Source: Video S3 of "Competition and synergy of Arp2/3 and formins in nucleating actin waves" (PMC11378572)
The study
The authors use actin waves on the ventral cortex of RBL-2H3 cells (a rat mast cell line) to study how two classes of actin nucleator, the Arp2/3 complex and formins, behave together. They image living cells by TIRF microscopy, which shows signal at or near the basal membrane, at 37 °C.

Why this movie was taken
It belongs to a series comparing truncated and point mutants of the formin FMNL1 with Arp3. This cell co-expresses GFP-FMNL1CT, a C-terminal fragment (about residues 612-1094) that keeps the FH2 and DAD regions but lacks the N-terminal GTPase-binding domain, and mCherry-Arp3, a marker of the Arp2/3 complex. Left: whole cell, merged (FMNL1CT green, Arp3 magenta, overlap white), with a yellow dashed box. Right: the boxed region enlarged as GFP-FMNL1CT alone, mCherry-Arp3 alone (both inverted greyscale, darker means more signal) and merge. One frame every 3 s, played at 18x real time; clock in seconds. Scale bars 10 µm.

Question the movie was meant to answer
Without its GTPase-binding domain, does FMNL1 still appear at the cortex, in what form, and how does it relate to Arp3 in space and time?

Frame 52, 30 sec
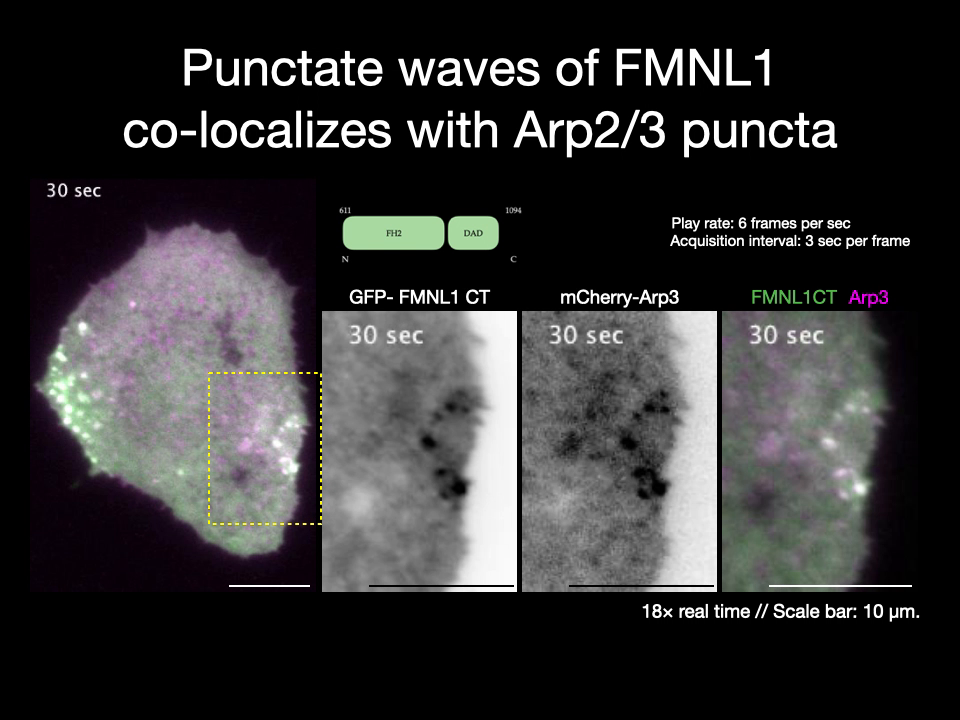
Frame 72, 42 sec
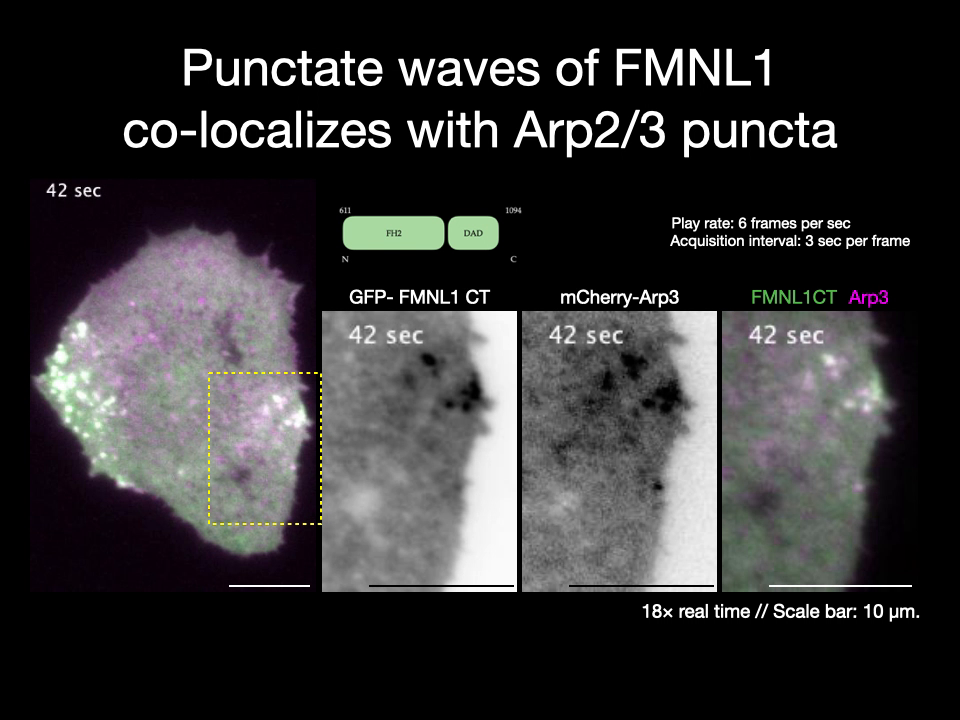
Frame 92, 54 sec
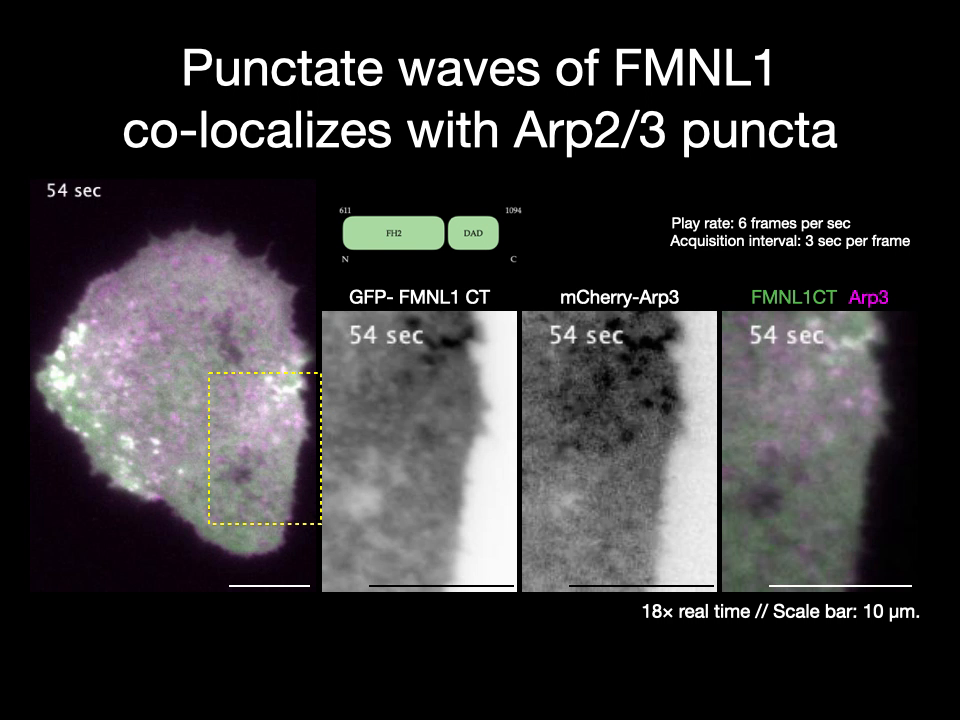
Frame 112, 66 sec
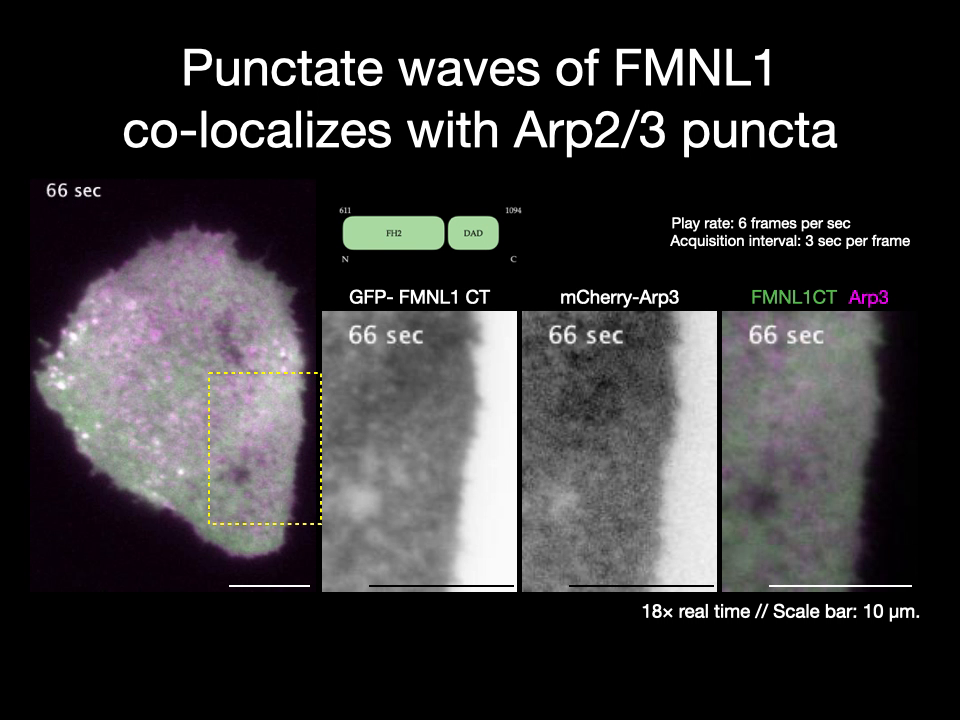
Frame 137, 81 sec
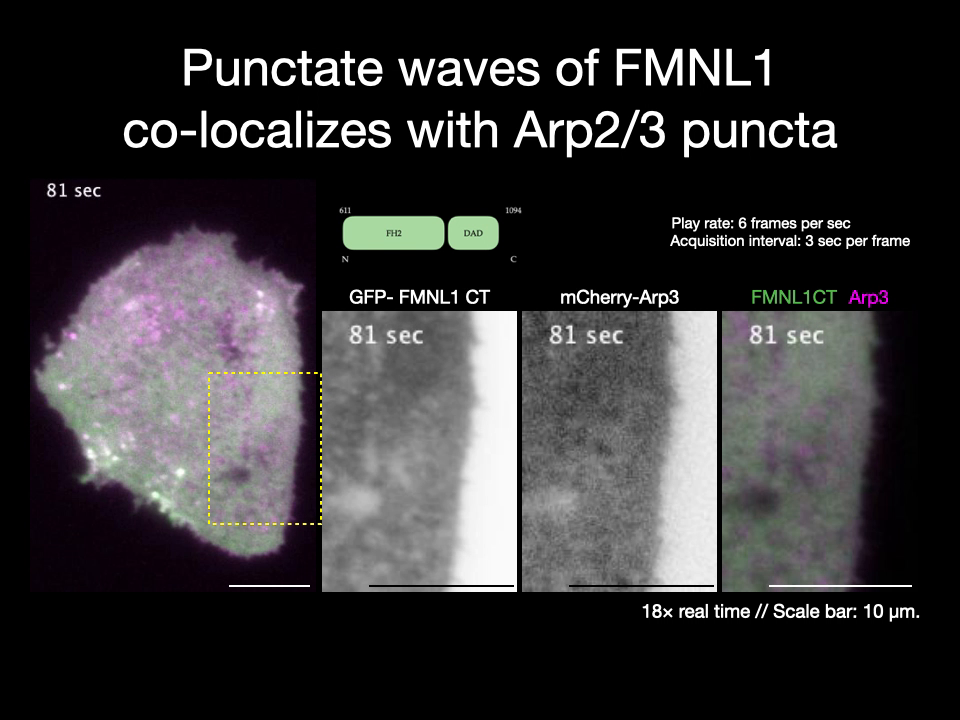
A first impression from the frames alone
A broad Arp3-only field fills recently fired cortex, as if the refractory period were longer for formin than for Arp2/3. Seen: from about 45 to 57 s many Arp3 puncta cover several micrometres behind and inward of the second front, ending at a fairly distinct border toward the lower tip. FMNL1CT there stays near haze. Much of this cortex carried shared puncta at about 12-33 s. Inference: Arp2/3 can re-assemble in cortex that is not yet competent to bind FMNL1CT. Capped ends or a depleted co-factor could cause this, and so could a back-spreading Arp3 wave that stalls. The notes call these puncta non-recruiting but do not link them to the local firing history.

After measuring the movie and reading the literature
Formin-poor Arp3 spots not explained by recent firing
In one cell a patch of branched-actin marker (Arp3) with few formin-fragment spots does appear at 45-60 s, but its formin-poor spots (10 of 12 at one threshold) lie mainly on cortex where the formin had not just fired, so a slower formin recovery is not supported.

Tests that cannot be run come first: there is no capping-protein or actin channel and no second FMNL1CT cell among the five other movies opened. Mechanism is therefore untested, and everything below is one cell.

What is seen: between 45 and 57 s Arp3 rises over about 64 um2 with a sharp lower border, and FMNL1CT puncta fade to none by 60 s. Frames and panel alignment are sound. But mean FMNL1CT in the inner field also rises, so puncta contrast is what is missing, and only 41% of the field had fired FMNL1CT puncta.

If formin were refractory, Arp3-only puncta should lie on fired cortex. At 48-57 s they were 0 of 6 fired against 7 of 8 unfired at 4 SD, and 2 of 9 against 10 of 12 at 3 SD. This meets the first reader's own refutation criterion. Over the whole cell, time since firing barely matters (rho 0.11, n=655), while edge distance matters more (0.97 to 0.63, rho -0.29, n=1384). Inner formin-poor puncta also occur in cortex that had rested: 8 of 11 in round 3 at 3 SD, though only 2 of 4 at 4 SD.

What went against my reading: the ratio at the Arp3 peak dips about 20% in round 2 and recovers in round 3. Recent events are slightly formin-poorer in every distance band. Inner blocks of matched Arp3 rise were near 1 in round 1, and rested round 3 exceeds round 2 in the brightest class. By 51-63 s some fired puncta are Arp3-only too (5 of 8 at 3 SD), consistent with Arp3 outlasting FMNL1CT. After removing distance and amplitude, round-2 history still predicts more FMNL1CT, not less (partial 0.51-0.64), but this did not repeat in round 3, so I do not claim memory.

Best inference, about 65%: FMNL1CT is visible as puncta mostly at strong, peripheral Arp3 sites, with Arp3 outlasting it at the end of an episode.

The paper reports co-localisation in 15/15 cells and a central preference of Arp2/3. Its Figure 2C and 4E merges show Arp3-only signal, and Figure S5 counts 147 Arp3 against 83 FMNL1CT peaks. Formin-poor Arp3 events are thus implicit there. What remains new is only the history and position breakdown in one cell; my searches found no prior test of it. Low interest.

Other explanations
1. Longer FMNL1CT refractory period (about 10%). Needed tests: ratio against time since firing (run, against); Arp3-only puncta on unfired cortex (run, against); capping protein or actin marker (cannot be run). For: ratio at Arp3 peak dips in round 2 (edge 1.11 to 0.91, p=0.001; inner 0.98 to 0.77, p=0.035) and recovers in round 3 (edge 1.04, p=0.4; inner 0.99, p=0.01) (blocks not independent); the 9-21 s whole-cell class is lowish (0.77, n=31); recent (<36 s) ratios are slightly below later ones in all three distance bands (0.90/0.98, 0.85/0.90, 0.62/0.73). Against: ratio rises with prior FMNL1CT peak, the opposite sign (rho 0.61-0.81 at 48-57 s); dip also in weakly fired blocks; whole-cell rho with time since firing is only 0.11 (n=655); blocks with no prior FMNL1CT event are just as poor (0.74, n=517).
2. Arp3 outlasting FMNL1CT at the end of an episode (about 15%, contributor). For: edge FMNL1CT peaks at 45 s, 162 by 54 s, Arp3 still 193; split weakens at 51-63 s. Against: median lag 0 s, edge and interior.
3. Display or optics (about 10%): unknown contrast limits, GFP drift, smoother GFP, uncertain detection of dim puncta. Does not produce the sharp-bordered Arp3 rise.
4. Stalled back-spreading Arp3 wave or capped ends: not tested, no marker.

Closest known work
Nearest opened: PMC11378572 (source): same construct and movie, co-localisation, central Arp2/3 preference, and Arp3 peaks outnumbering FMNL1CT peaks; left over is only the per-punctum relation to position and history in one cell. PMC10985548 (opened in passages): same lab, FMNL1, mDia3 and FHDC1 timing in mast-cell waves, with Arp3 timing; no FMNL1CT in the passages read. PMC5762918 and PMC5364437 (abstracts only): mast-cell membrane-shape waves; FMNL2/3 at lamellipodium tips without effect on Arp2/3 incorporation. Neither abstract tests formin versus Arp2/3 refractoriness. The source's ref 33 on the refractory phase was not found by search, so not read.

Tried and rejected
Single-frame puncta counts were too noisy in the dim field. Hand-picked spot traces mostly missed puncta and were not used. A memory reading of round 2 failed to repeat in round 3. Whole-cell analysis uses merge colours and many small events, so trends only. Saturation: up to 1.6% of box pixels at 45 s and 3% at 165 s including the scale bar, so bright round-3 ratios may be biased. History before t=0 is unknown. Capping protein, actin marker and a second FMNL1CT cell were not available.

